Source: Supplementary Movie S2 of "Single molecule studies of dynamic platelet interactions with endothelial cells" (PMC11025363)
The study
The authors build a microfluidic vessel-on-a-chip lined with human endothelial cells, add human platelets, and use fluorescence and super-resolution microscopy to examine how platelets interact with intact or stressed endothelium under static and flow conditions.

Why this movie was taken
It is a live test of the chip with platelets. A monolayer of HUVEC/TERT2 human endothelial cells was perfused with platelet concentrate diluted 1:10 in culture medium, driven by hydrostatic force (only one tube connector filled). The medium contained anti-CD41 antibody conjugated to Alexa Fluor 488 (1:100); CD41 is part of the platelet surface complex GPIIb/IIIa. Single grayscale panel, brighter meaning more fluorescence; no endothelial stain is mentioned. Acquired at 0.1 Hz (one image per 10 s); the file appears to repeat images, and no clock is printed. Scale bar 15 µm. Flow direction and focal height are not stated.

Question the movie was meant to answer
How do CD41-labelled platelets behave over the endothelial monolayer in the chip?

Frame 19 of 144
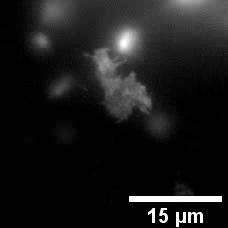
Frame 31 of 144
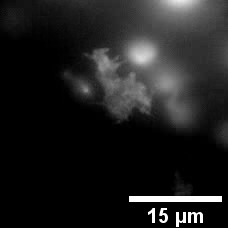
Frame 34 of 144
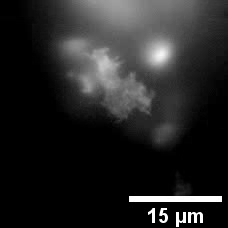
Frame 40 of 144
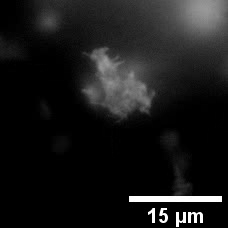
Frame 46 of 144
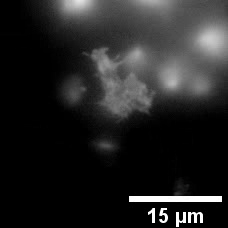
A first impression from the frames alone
The tethered platelet goes from wide swings to close confinement over its anchor without flattening. Seen in frames: early on (19–46) the body ranges several µm around the anchor and is often faint or blurred. From about 101 to 136 it stays within about 1 µm, almost over the original anchor spot, and is compact and often brighter than the patch. Brightening relative to the patch is the reverse of what equal bleaching would give, so it has probably come nearer the focal plane. Inference: the tether shortens or a second contact forms, pulling the body onto the surface, a possible step between tethering and spreading. Weaker flow late in the run could also reduce the swing.

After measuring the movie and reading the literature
Swinging tethered platelet settles near its anchor
In one movie, one platelet-sized body that had ranged up to 4 µm from a bright anchor spot on a blood-vessel cell layer ended up almost still within 1 µm of that spot for about two minutes, staying compact rather than flattening; why it settled is not known.

The cause is untested, and the one available test of a second foothold failed: signal at the proposed contact point beat its mirror point in 1 of 6 images at frames 85-100 and 8 of 12 later. What follows concerns one body in one movie.

What is seen is a change in mobility. The movie has 48 distinct images 10 s apart, with a laterally stable patch. At frames 13-25 the body lies about 4 µm from a bright anchor spot. It is over the spot at frames 31-40, swings out to 1.4-2.4 µm, holds 1.4-1.6 µm at frames 85-100, and then stays within 1 µm in 12 of 12 images at frames 103-136. Steps above half a micrometre occur in 9 of 11 early intervals, 0 of 6 at frames 85-100 and 1 of 12 late. Removing crowded images or using intensity centroids leaves this unchanged. The body ends compact, 2.0 x 2.75 µm, and brighter relative to the patch (0.7-1.1 rising to 1.3-1.6), although it was also bright at frames 37 and 76.

So late confinement without flattening stands, but not a simple passage from far to near: the early approach was reversed, and mean distance at frames 19-46 does not differ from late (p=0.25). The anchor spot is also near background in 6 of 6 images at frames 52-67, even when the patch is sharp, and returns 0.4 µm away. Exchange of platelets is therefore a serious rival.

I favour, weakly (38%), firmer holding of the same platelet close to its anchor. A point on the body and a neighbouring patch filament are suggestive by eye only. Tether shortening cannot be measured, since the tether is rarely visible and height is unknown. Flow was not measured; late image similarity reflects static structure, and steady flow in Movie S1 is another run. The patch loses fine texture, so brightening does not prove descent, although focus cannot reduce sideways movement.

The paper cites this movie for binding and aggregation only. All four main figures and Supplementary Figures S1, S2 and S5 show no such event. The nearest opened paper describes CD41-rich tethers anchored to endothelium under flow, but there the body leaves; tethers aiding firm adhesion are known. What is left is a single time trace of a body settling near its anchor. Contact imaging with recorded flow, on more platelets, would decide.

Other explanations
1. Exchange of platelets during f52-67 or at the crowded f70/f85, about 23%. For: anchor lost in 6 of 6 images while the patch is sharp (f58), returns 0.4 µm away. Against: a body was fitted in every one of the 44 images from f13 on, with similar amplitude (51-76) and steps of at most 1.5 µm in f46-70.
2. Weaker or changed flow, about 15%. For: hydrostatic drive; flow in S2 not measured. Late background similarity rises (0.37 against 0.1), but equally at lags 1-8, so it reads as static structure. Against: passing bodies still change late; Movie S1, same drive, shows steady 6-7 px/frame for 401 frames, though that is another run.
3. Active tether shortening alone, about 12%. For: distance falls overall (Spearman -0.56). Against: not monotonic; no contracting tether seen.
4. Focal shift as the main cause of the brighter, sharper look, about 6%. For: patch fine/coarse texture falls 0.59 to about 0.50 and edges match about 1.5 px of blur. Against: the patch also changed shape (residual only 0.125 to 0.108), and focus cannot cut lateral movement. It does mean brightening does not prove descent.
5. Other, about 6%, including continued antibody staining as a cause of brightening.

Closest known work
Nearest: PMC13385270 (opened by passages): αIIb (CD41)-rich platelet tethers anchored to endothelium under flow. Same: CD41-bright anchoring extension on endothelium. Differs: the body detaches and leaves the tether; here the body stays and settles.
PMC6763557 (review, opened by passages): membrane tethers prolong adhesion and facilitate αIIbβ3 bonding. Same: tether then firmer adhesion. Differs: VWF surfaces, higher shear; no single-body confinement trace in the passages read.
PMC5668372 (opened by passages): filopodial retraction pulls fibrin (about 0.003 µm/s). Differs: clot, no endothelium or flow.
PMC7281675 (opened by passages): transient filopodia before spreading on collagen IV or fibrinogen. Differs: purified ligands.
Left as new: only one time trace of a body on endothelium at low flow becoming confined near its anchor without spreading.

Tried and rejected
- Second contact at the lower-right point: band-pass signal against mirror point, not supported; claim lowered.
- Smooth approach from wide swing to closeness: rejected, f31-40 already close.
- Slower flow from image similarity: not shown, equal at all lags.
- Lateral drift: rejected. Crowded images or fitting method: excluded or changed, result holds.
- Bleaching: patch loss of 15% is too small to explain the ratio rise.
- Patch region in a check misplaced; redone in a check. First script failed.
- Movie S1 cross-correlation gives about 0.5 µm/s, not the stated 5.8; only its steadiness is used.
- Levene p values (4e-5, 5e-4) treat correlated images as independent and are optimistic.

